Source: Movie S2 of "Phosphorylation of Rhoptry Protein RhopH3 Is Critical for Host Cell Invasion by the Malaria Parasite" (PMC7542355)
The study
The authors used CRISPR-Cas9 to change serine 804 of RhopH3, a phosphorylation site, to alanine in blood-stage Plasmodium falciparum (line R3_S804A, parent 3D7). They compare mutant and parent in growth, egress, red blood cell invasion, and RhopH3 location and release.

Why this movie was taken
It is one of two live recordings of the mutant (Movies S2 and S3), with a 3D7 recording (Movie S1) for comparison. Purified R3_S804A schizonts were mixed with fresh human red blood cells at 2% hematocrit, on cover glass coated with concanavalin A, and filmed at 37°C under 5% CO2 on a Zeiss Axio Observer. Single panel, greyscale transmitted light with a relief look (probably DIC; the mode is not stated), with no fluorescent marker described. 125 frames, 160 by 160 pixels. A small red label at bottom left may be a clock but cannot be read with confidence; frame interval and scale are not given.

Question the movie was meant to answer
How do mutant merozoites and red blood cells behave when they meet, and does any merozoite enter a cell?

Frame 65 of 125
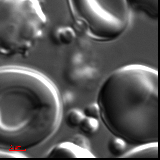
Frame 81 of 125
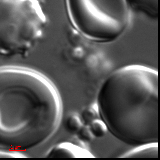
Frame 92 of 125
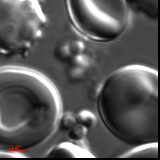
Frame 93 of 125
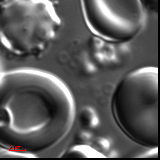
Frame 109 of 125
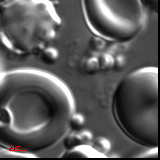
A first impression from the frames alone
One stretch of host membrane is deformed again and again, once deeply, and always recovers without entry or crenation. Seen: the rim is notched at frame 61, buckles deeply around a body at 65, is indented again near 75 and 86-89, and stays shallowly dented from 93 to about 115. It is smooth at 121 and 125, and the cell never crenates. Known: in wild-type parasites, strong deformation usually comes before junction formation and entry. Inference: S804A parasites may grip and deform hosts but repeatedly fail to commit, a cycle of engagement and release just before or at junction formation. The identity of the deforming parasite is not secure, and wild-type merozoites also fail.

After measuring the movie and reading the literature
Mutant malaria parasite repeatedly dents red cell
In one filmed contact, a mutant malaria parasite (or a small cluster of them) stayed against a red blood cell and its edge was pushed in several times within about half a minute, once by roughly a parasite's width, springing back each time with no entry seen.

What could not be tested comes first. No marker shows calcium, a junction or rhoptry discharge, one parasite cannot be followed through defocus, and about six minutes of the film are missing. The finding is one red cell in one of two mutant movies.

Before entering a red cell, a malaria merozoite usually pushes and wraps the membrane. The source paper says the RhopH3-S804A mutant attaches and then lets go, and mentions deformation only for the parent. In Movie S2 the rim of the upper red cell is still for 36 frames (0 of 36 reach 2 px). Then 10 of the 32 frames 61-92 are pushed in by 2 px or more, with returns to rest between. The deepest dent, at 65, is about 10 px, or 1.2 um if the label reads 2 um. At 61, 65-66 and 70 the neighbouring rim moves too and is visibly bent. The pulses at 86-91 are weaker: 89 and 91 failed a stricter scan. A body lies at the rim almost continuously from 40 to 92, which suggests one engaged parasite pushing repeatedly. Several neighbours taking turns remains possible.

The first reader's second half needs correcting. Frames 92 and 93 are not consecutive; Fig. 2F-b goes from 00:48 to 07:53. After the cut, 0 of 33 frames show a measurable deep dent; the visible wave is about 1 px and cannot be joined to the earlier contact. 'Always recovers' holds only for the pulses of 61-91.

The other movies do not support a mutant-specific cycle. In S3 a mutant merozoite sits for about 150 frames without a deep dent visible, then leaves. In S1 a 3D7 contact shows one bout, then entry and crenation, with a residual body confusing the view. Mutant invasion is reduced only by about 40-50%, and wild-type merozoites often fail too.

The behaviour is in print. Waves of deformation are described for wild type (PMC4344246). Merozoites lacking PfRh5, PTRAMP or CSS make repeated deforming attempts without entry or echinocytosis (PMC9712106). RON11-depleted merozoites deform longer but crenate the cell (PMC11441699). What is left is small: in one contact, an S804A merozoite, whose line releases AMA1 and RAP1 normally, could still strongly dent its host, a detail the paper does not describe. Arrest just before the junction, and any role of S804A, are untested. Scoring many uncut S804A and 3D7 contacts with a calcium dye would decide.

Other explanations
1) Normal behaviour of a failing merozoite, unrelated to the mutation: about 0.7 as the cause (compatible with the explanation above). For: wild-type deformation can come in waves and non-invaders also deform; mutant invasion is reduced only by about 40-50% in the text. Against: most wild-type non-invaders deform weakly or not at all, so the frame-65 dent is at the strong end. 2) Different merozoites of the cluster each making a dent: about 0.25. For: several bodies nearby, and the dent site moves along the rim (about 130, then 145, then 118 degrees). Against: a body is at the rim almost throughout. 3) Passive pushing by the cluster or optical overlap: about 0.1 for 61-70, about 0.4 for 86-91. Against for 61-70: flanking rim moves too and the rim is visibly bent. 4) Drift or repeated frames: excluded for 61-92 (no whole-field shift above 0.3 px, no duplicates); the cut undermines every link from 93 on. 5) Entry in the missing minutes: about 0.05; no parasite or crenation seen at 121-125.

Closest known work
Nearest: PMC9712106 (opened). PfRh5, PTRAMP and CSS knockouts deform the red cell, go through rounds of increasing and decreasing surface contact 'as the parasite continued to make unsuccessful attempts to invade', without invasion or echinocytosis; it states merozoites are capable of multiple rounds of strong deformations. Same: pulses, recovery, no entry, no crenation. Different: the gene, and 3D counts of many contacts against one cell here. PMC4344246 (opened): deformation 'can occur in multiple waves'; most invaders deform strongly, most non-invaders weakly or not at all. PMC11441699 (opened): RON11-depleted merozoites deform strongly and longer, 0/53 enter, but 33/44 cause echinocytosis; that last outcome differs. PMC5365315 (opened by keyword): RhopH3 truncation gives an invasion defect; passages found describe egress filming, none host deformation. PMC7075938, PMC8828742, PMC7644091: abstracts in search results only. Left as new: one example that an S804A merozoite can strongly dent a host.

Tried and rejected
Rim matching on S3: drift and one biased ray band, not used. The same on other red cells of S2: false hits where bodies cross the rim (e.g. 9-10 px at frames 47-50 on the right cell), so used only with images; this also warns that depth on the upper cell needs the picture check, which the 61-75 dents pass. Rim radius across the cut: focus differs, so each segment has its own reference. Frame-65 depth hits the 10 px search cap. S1 was judged by eye only, because a residual body overlies the contact. Time per frame (about 0.8-0.9 s) is inferred from figure panels. The red label is a static scale bar, not a clock.

